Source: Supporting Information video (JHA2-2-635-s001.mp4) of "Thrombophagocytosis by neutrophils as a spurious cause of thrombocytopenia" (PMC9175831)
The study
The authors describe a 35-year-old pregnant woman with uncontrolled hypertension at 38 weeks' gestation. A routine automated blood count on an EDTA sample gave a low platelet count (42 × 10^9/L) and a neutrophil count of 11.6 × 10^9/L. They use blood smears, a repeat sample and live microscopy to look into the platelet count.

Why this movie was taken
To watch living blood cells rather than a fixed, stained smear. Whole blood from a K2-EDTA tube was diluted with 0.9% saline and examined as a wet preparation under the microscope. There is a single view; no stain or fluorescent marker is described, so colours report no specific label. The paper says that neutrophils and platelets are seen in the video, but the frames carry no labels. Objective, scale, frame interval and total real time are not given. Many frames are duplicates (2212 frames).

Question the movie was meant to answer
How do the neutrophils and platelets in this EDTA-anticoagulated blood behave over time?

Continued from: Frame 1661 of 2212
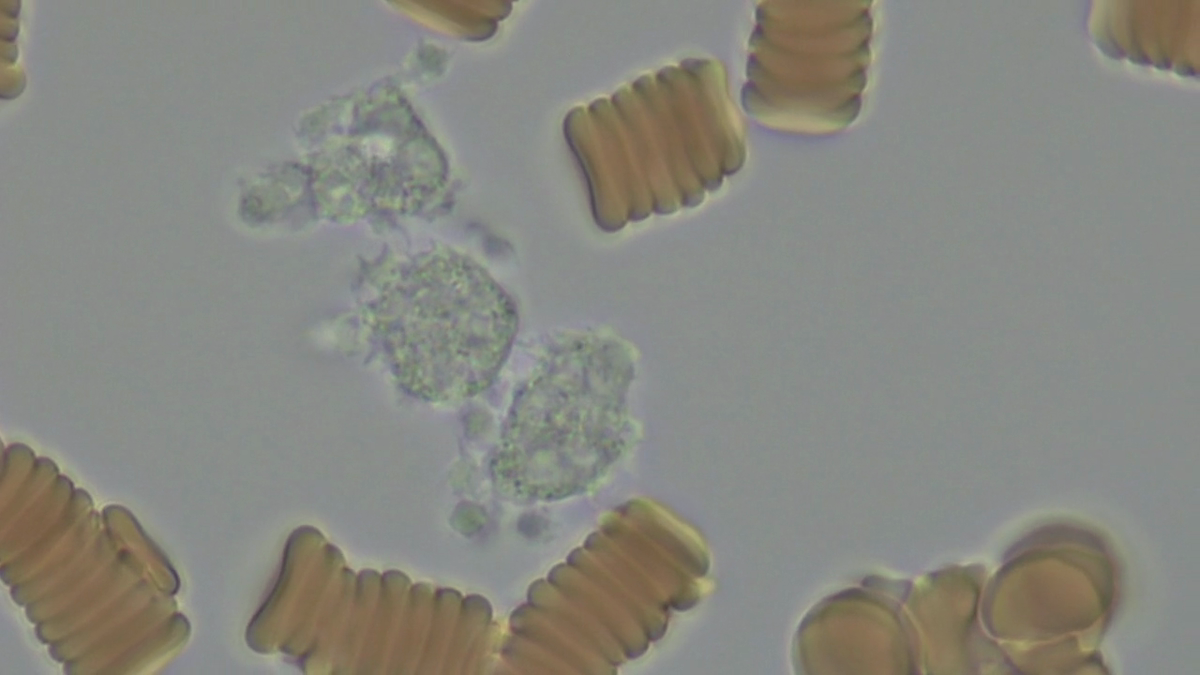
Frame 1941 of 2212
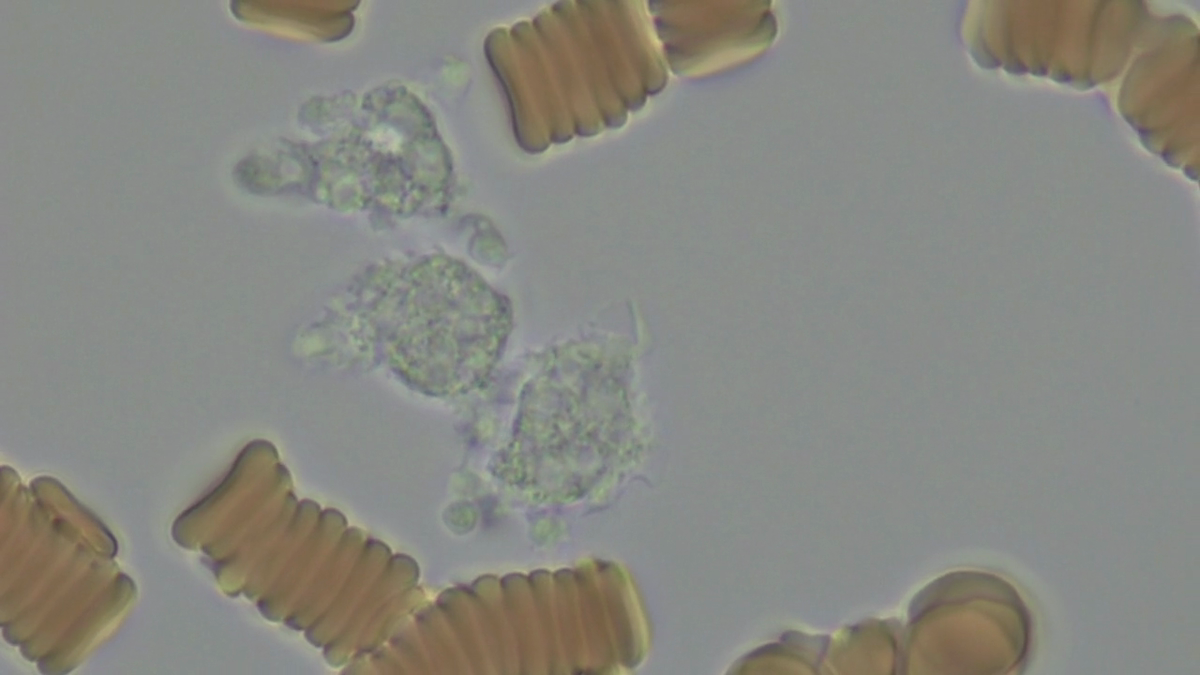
The lower neutrophil keeps withdrawing its front but leaves a hair-like process behind at one corner. The blunt edge first flattens, then sinks back slightly, while the thread becomes visible and lengthens. A retraction fibre, membrane still held to the glass, would fit, but its end reaches a little beyond the recent edge, so an actin-bundled filopodium growing outward is also plausible. Finer hairs now show along its sides, partly because focus has shifted.

The middle neutrophil, in contrast, continues to push out. Its ruffled shoulder fills with granular cytoplasm and merges with the side process, which reaches farther downstream while the body follows slightly. This is active spreading, with the flow perhaps favouring its direction.

The same focus shift resolves the small bodies better: a rounded, granular one sits between the upper and middle neutrophils, and the pair behind the lower cell persists, one shifting slightly outward. They remain attached while rouleaux drift past, which strengthens persistent platelet–neutrophil attachment, though no capture is shown and blebs are not excluded.

The upper neutrophil's downstream lobe looks smoother and more continuous with the body, making pinching-off less likely. The two approaching rouleaux now appear to meet, and the angled pair opens its angle without separating.

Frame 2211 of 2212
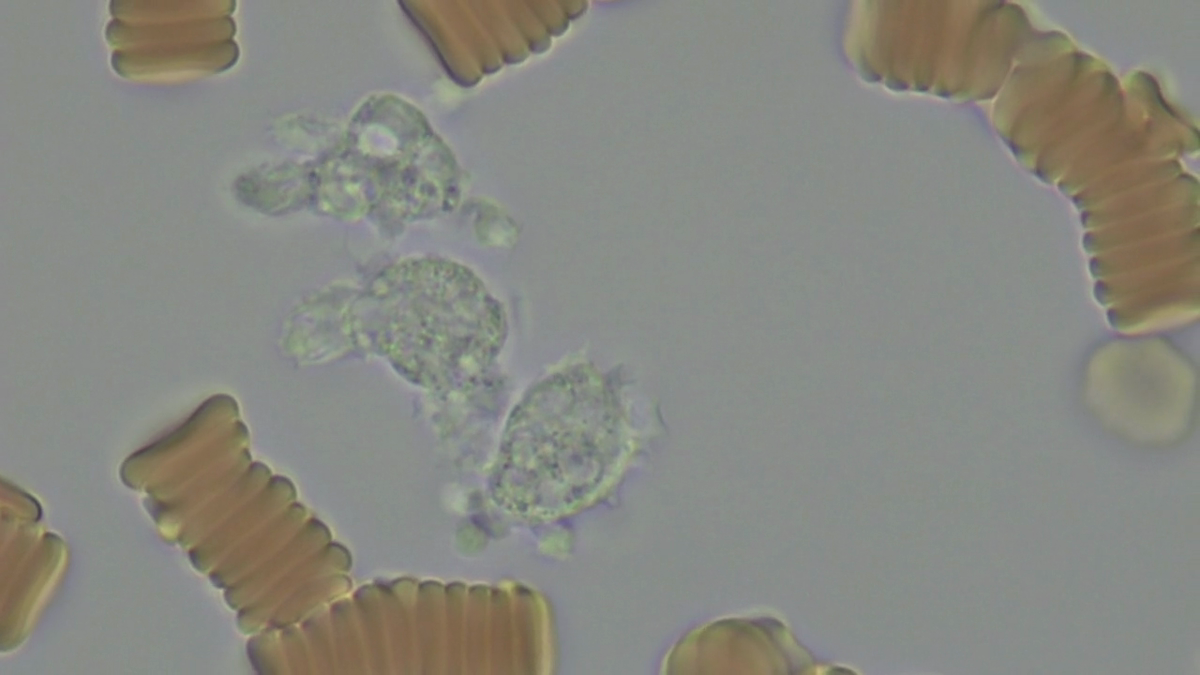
The lower neutrophil finishes withdrawing its front: the blunt edge tapers back, the hair-like process gradually shortens until it is lost, and the body settles slightly rearward into a compact, tilted oval still fringed with fine spikes on the flank away from the middle cell. A retraction fibre reeled in or released, or a filopodium collapsing, would fit equally well, and focus contributes. The small bodies behind it shift back with the rear, having earlier followed it forward, so they are attached to this cell and not just stuck to the glass.

The middle neutrophil's side process fills out into a broad, pale leaf with fine ridges and little gain in reach, and a ragged pale sheet appears along its border with the lower cell. Thin spreading membrane fits this better than a cluster of tip platelets. The upper cell holds its place. Sharply rounded spaces show in it and in the lower cell, some with darker contents. They are probably vacuoles; in other EDTA bloods, vacuolated neutrophils contain engulfed platelets (PMC12067165), but no uptake is seen here.

The rouleaux drift on, still joined. The movie thus shows slowly moving, remodelling neutrophils with persistently attached, probable platelets. That is consistent with satellitism, and perhaps engulfment, but no clear capture is seen, and three cells cannot by themselves account for the low count.

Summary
Calcium-poor EDTA blood normally keeps platelets separate, but neutrophils can still adhere and move in it. Here three granular cells, probably neutrophils, hold on as a chain while plasma carries rouleaux past (frames 1–2211). The lower neutrophil draws in a trailing process (226), extends a granule-poor front lobe (376), fills it with granular cytoplasm (576) and flares it into two points (1241), while its rear moves up by more than a red-cell diameter and its body by about two-thirds of one (226–1496). It then withdraws the front (1661) and settles back as a compact oval (2211). This is slow, halting crawling, probably through actin protrusion and actomyosin contraction. The upper cell shifts about one red-cell diameter downstream, first in quick steps with neighbouring red cells (291–446), then gradually while spreading (576–1241), and forms a lobe (1356–1496). The middle cell stays put at first and retracts a process (956–1091), then ruffles and extends its side process (1661–2211). Small rounded bodies, probably platelets, persist at the margins. A free, probable platelet passes the lower cell (376–576) and leaves uncaptured by 1241. Real times are unknown.

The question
The movie answers the question partly. The neutrophils are alive, change shape continually and move slowly against or along the flow. Probable platelets stay at their margins while free cells drift past. One body beside the lower neutrophil swings in and comes to rest on a stalk (1–226), either a late capture or a tethered platelet settling. Bodies behind this cell follow its rear forward by 1496 and back by 2211, the best evidence for attachment. This is consistent with platelet satellitism. Rounded spaces with darker contents (771, 1241, 2211) leave engulfed platelets possible; in another patient's EDTA blood, 80% of neutrophils contained platelets (PMC12067165). However, no uptake or unambiguous capture is shown, and the one well-followed free platelet passes by. Without labels, membrane blebs and ordinary vacuoles remain possible. Three cells, with no non-EDTA comparison, cannot show that EDTA causes attachment or explain the platelet count.

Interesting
1. The lower neutrophil advances, stalls and falls back over its own protrusion's lifetime (376–2211), although EDTA removes cations that integrins need. It may use cation-independent adhesion, or its front may fail to form stable new attachments. The movement is certain; the cause is a guess. Track actin and adhesion sites in EDTA, citrate and heparin blood, with integrin or myosin inhibitors.

2. The upper and lower neutrophils keep clear, rounded spaces, some with a dark centre (1, 771, 1241, 2211). They could be vacuoles from storage in EDTA, fluid uptake or phagosomes holding platelets. I am moderately sure they are vacuoles and unsure of their contents. Compare fresh and stored samples, and EDTA with citrate, using a fluid-phase dye, CD61 label and electron microscopy.

3. Rouleaux persist despite saline dilution, and one right-angled pair stays joined while its angle opens (226–2211). Raised fibrinogen in pregnancy probably contributes. Stacking is clear; its cause is untested. Measure fibrinogen and immunoglobulins, and resuspend washed red cells in plasma with and without fibrinogen.

